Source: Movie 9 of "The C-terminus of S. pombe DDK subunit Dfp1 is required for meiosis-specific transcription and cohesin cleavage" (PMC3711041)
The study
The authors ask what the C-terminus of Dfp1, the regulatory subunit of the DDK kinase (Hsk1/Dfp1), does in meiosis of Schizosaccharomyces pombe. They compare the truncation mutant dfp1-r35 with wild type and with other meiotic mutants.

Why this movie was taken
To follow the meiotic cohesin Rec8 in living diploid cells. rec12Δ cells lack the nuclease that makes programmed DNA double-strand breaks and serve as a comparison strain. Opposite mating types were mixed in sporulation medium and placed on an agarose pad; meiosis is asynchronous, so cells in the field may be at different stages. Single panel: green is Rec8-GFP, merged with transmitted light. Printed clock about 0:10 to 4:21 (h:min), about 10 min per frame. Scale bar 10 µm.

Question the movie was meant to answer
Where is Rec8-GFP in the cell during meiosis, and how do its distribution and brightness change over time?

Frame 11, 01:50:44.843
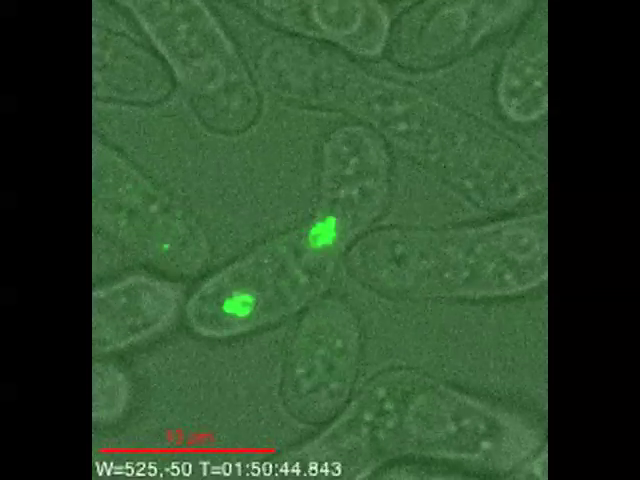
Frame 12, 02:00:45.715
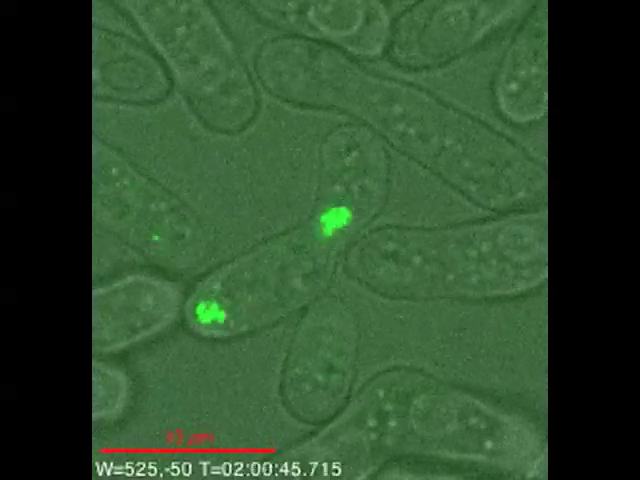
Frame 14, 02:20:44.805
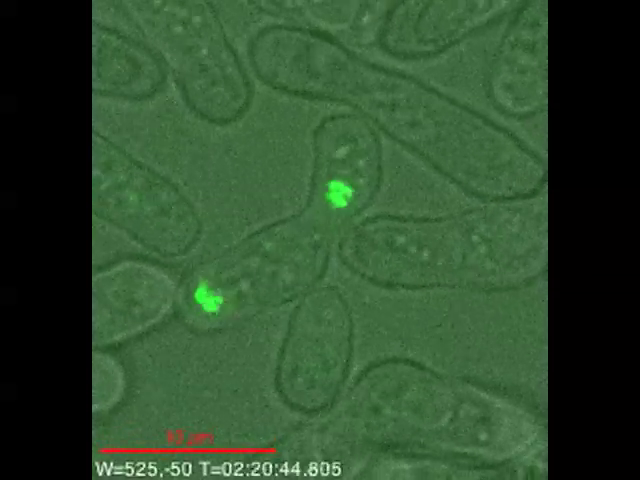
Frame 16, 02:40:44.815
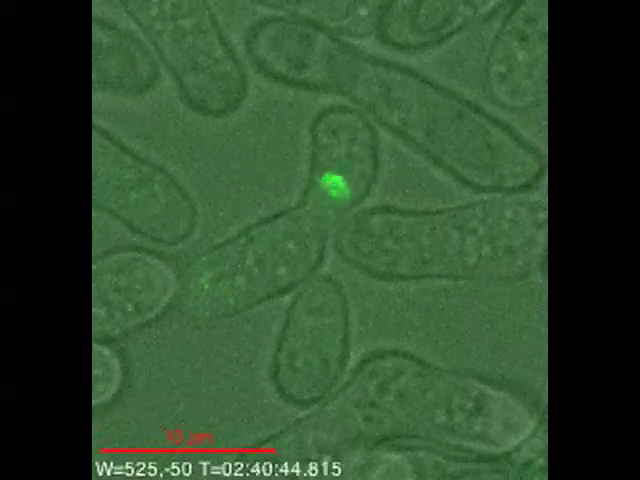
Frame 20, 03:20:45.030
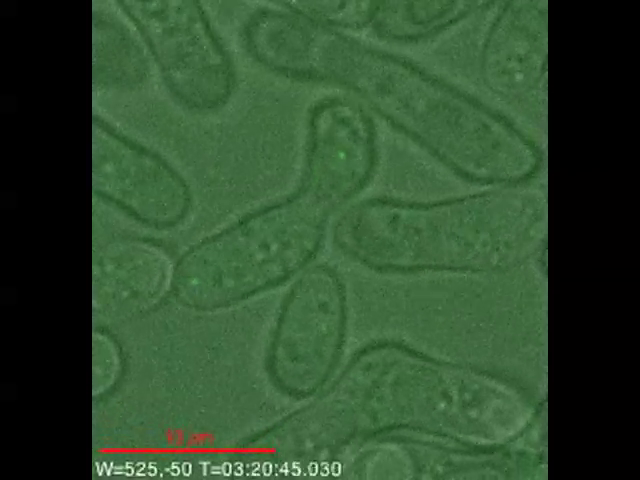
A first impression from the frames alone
Two sister nuclei of one zygote lose extensive Rec8 about one frame apart. Seen: at 2:30 the far set is dimmed and rounded while the neck set is still a bright bent band. At 2:40 the far set is almost gone while the neck set is dim but extensive. At 2:50 the neck set is only a dot. Known: fission yeast divides inside an intact nuclear envelope, so the products can be separate compartments. Inference: separase activation, securin destruction or PP2A opposition may be decided within each nucleus despite continuous cytoplasm. Unequal chromosome content after achiasmate segregation could also give the nuclei different timing.

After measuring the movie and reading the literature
Two sister nuclei lose their cohesin minutes apart
In one of two scoreable yeast cells going through meiosis without recombination, the two separated chromosome sets lost most of their Rec8 cohesin in different ten-minute frames, although they sit in one cell.

What cannot be tested comes first. There is no z-stack, DNA, envelope or securin marker, so the cause of the lag is unknown, and only one of the two rec12Δ zygotes in this movie shows it.

Rec8 holds sister chromatids together. In normal fission yeast meiosis most of it goes at the first division, leaving one focus per daughter nucleus (PMC8061692). In the main zygote the two sets separate at 1:40 yet keep extensive Rec8 for about an hour, as the paper reports on average for rec12Δ (50.5 min against 10).

The sets then lose it in different frames. At 2:20 they carry similar signal (80k and 83k). At 2:40 the far set is down to 12.3k, near its later floor of 8-9k, while the neck set still has 56.7k. At 2:50 only dots remain. At 2:30 the far set already has a lower peak (112 against 160), but its summed signal has hardly changed and it is wider, so "dimmed" holds for peak brightness only.

Focus is the serious rival. The far end of the cell is least sharp at 2:40 (3.4 against 4.2 at 2:30), more so than the neck end. Against focus loss, small dots remain in the far set in that frame, and in-plane blurring strong enough to flatten the 2:30 set still leaves at least 55k. Signal lost beyond the stack is not modelled. I put a real lag at 0.8.

In one wild-type and one dfp1-r35 zygote the two sets fade in the same frame (ratios 0.73 and 0.95), though there the loss falls at the division itself. The second rec12Δ zygote, at the image edge, also loses Rec8 from both lobes in one interval, promptly, even though its lobes are unequal. So neither the delay nor the lag is general in this mutant.

I infer that when removal comes after the sets are apart, each can go at its own time. Budding yeast gives the precedent: nuclei sharing a cytoplasm start anaphase asynchronously in 59.6% of binucleate zygotes (PMC6602339). Unequal content, or different clearance of cleaved Rec8-GFP, would fit too.

Fig. 6A prints this very zygote, and its 70 min panel shows one set bright and the other gone. The paper does not remark on it and scores one time per cell. What is left is a single, probably real, case of a known kind. One-minute z-stacks of rec12Δ with a histone and securin marker would settle it.

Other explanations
1. Far set left the imaged depth first (0.15). For: far end least sharp at 2:40; far set wider and lower at 2:30. Against: dots remain in the far set at 2:40; blurring the 2:30 far set in the plane with sigma up to 16 px keeps core flux at 55k or more, whereas 12.3k is measured. That simulation does not model flux lost outside the stack or by deconvolution. Nine-section deconvolved projection is stated for LacI-GFP and only inferred for Rec8-GFP. Sharpness at 2:50 returns near the 2:30 value with the far signal still gone, but by then the neck is gone too, so this does not discriminate.
2. Unequal chromosome content or Rec8 load (0.2; may feed into timing). For: far 85k v neck 110k at 1:50; achiasmate segregation is often unequal. Against: near equal at 2:20; the left zygote has a 4-fold unequal pair of lobes with no lag. No DNA marker, so open.
3. Same cleavage time, different clearance of the cleaved GFP fragment (0.15). For: the far set is smooth before it goes, and its sum has barely dropped at 2:30, as for released fragment filling a nucleus. Against: the neck is still a bright band at 2:30. Virtual envelope breakdown is at anaphase II (PMC4735346), and long-lived foci argue against that stage.
4. Bleaching or display scaling (<0.02): shared by both sets; background median 42.5 in frames 1-24.
5. A lag of only a few minutes caught by the sampling: compatible with the data.

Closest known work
PMC6602339 (opened), nearest: two mitotic spindles in one budding yeast cytoplasm start anaphase asynchronously in 59.6% of 47 binucleate zygotes; checkpoint complexes are nuclear-confined. Same: separate anaphase timing in a shared cytoplasm, closed division. Differs: mitosis, unfused nuclei, spindle elongation scored rather than Rec8. 
PMC3711041 (source, opened): rec12Δ delay per cell, asymmetric frame printed without comment.
PMC8061692 (opened): wild-type atlas; Rec8 falls to one focus per daughter nucleus about 15 min after MI. No rec12Δ or sister lag in the passages read.
PMC8061696 (opened, passages): attachment errors in rec12Δ meiosis I; no sister Rec8 timing in those passages.
PMC4735346 (opened, passages): virtual envelope breakdown at anaphase II.
PMC7712896 (opened, passages): proteasome subunit Rpn11 during sporulation.
PMC8629431 (abstract only): in mouse oocytes cohesin protection depends on the spindle-chromosome complex, not the cytoplasm.
Left as new: a lag in Rec8 loss between the two products of one meiosis I, in one cell.

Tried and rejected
First crops missed the sets, redone. Focus loss: tested with unthresholded flux, simulated blur and outline sharpness; made less likely, not excluded, and the sharpness result went against my reading. The 31-fold ratio was replaced by 4.6-fold as the safer number. Bleaching and scaling rejected. Left zygote: first set aside as cut off, now counted as a rec12Δ zygote without a lag, with the caveat that it is at the image edge. The second dfp1-r35 zygote was a single mass at frame 4, so not scoreable. Searches for sister-nucleus asynchrony in fission yeast meiosis gave no direct report.

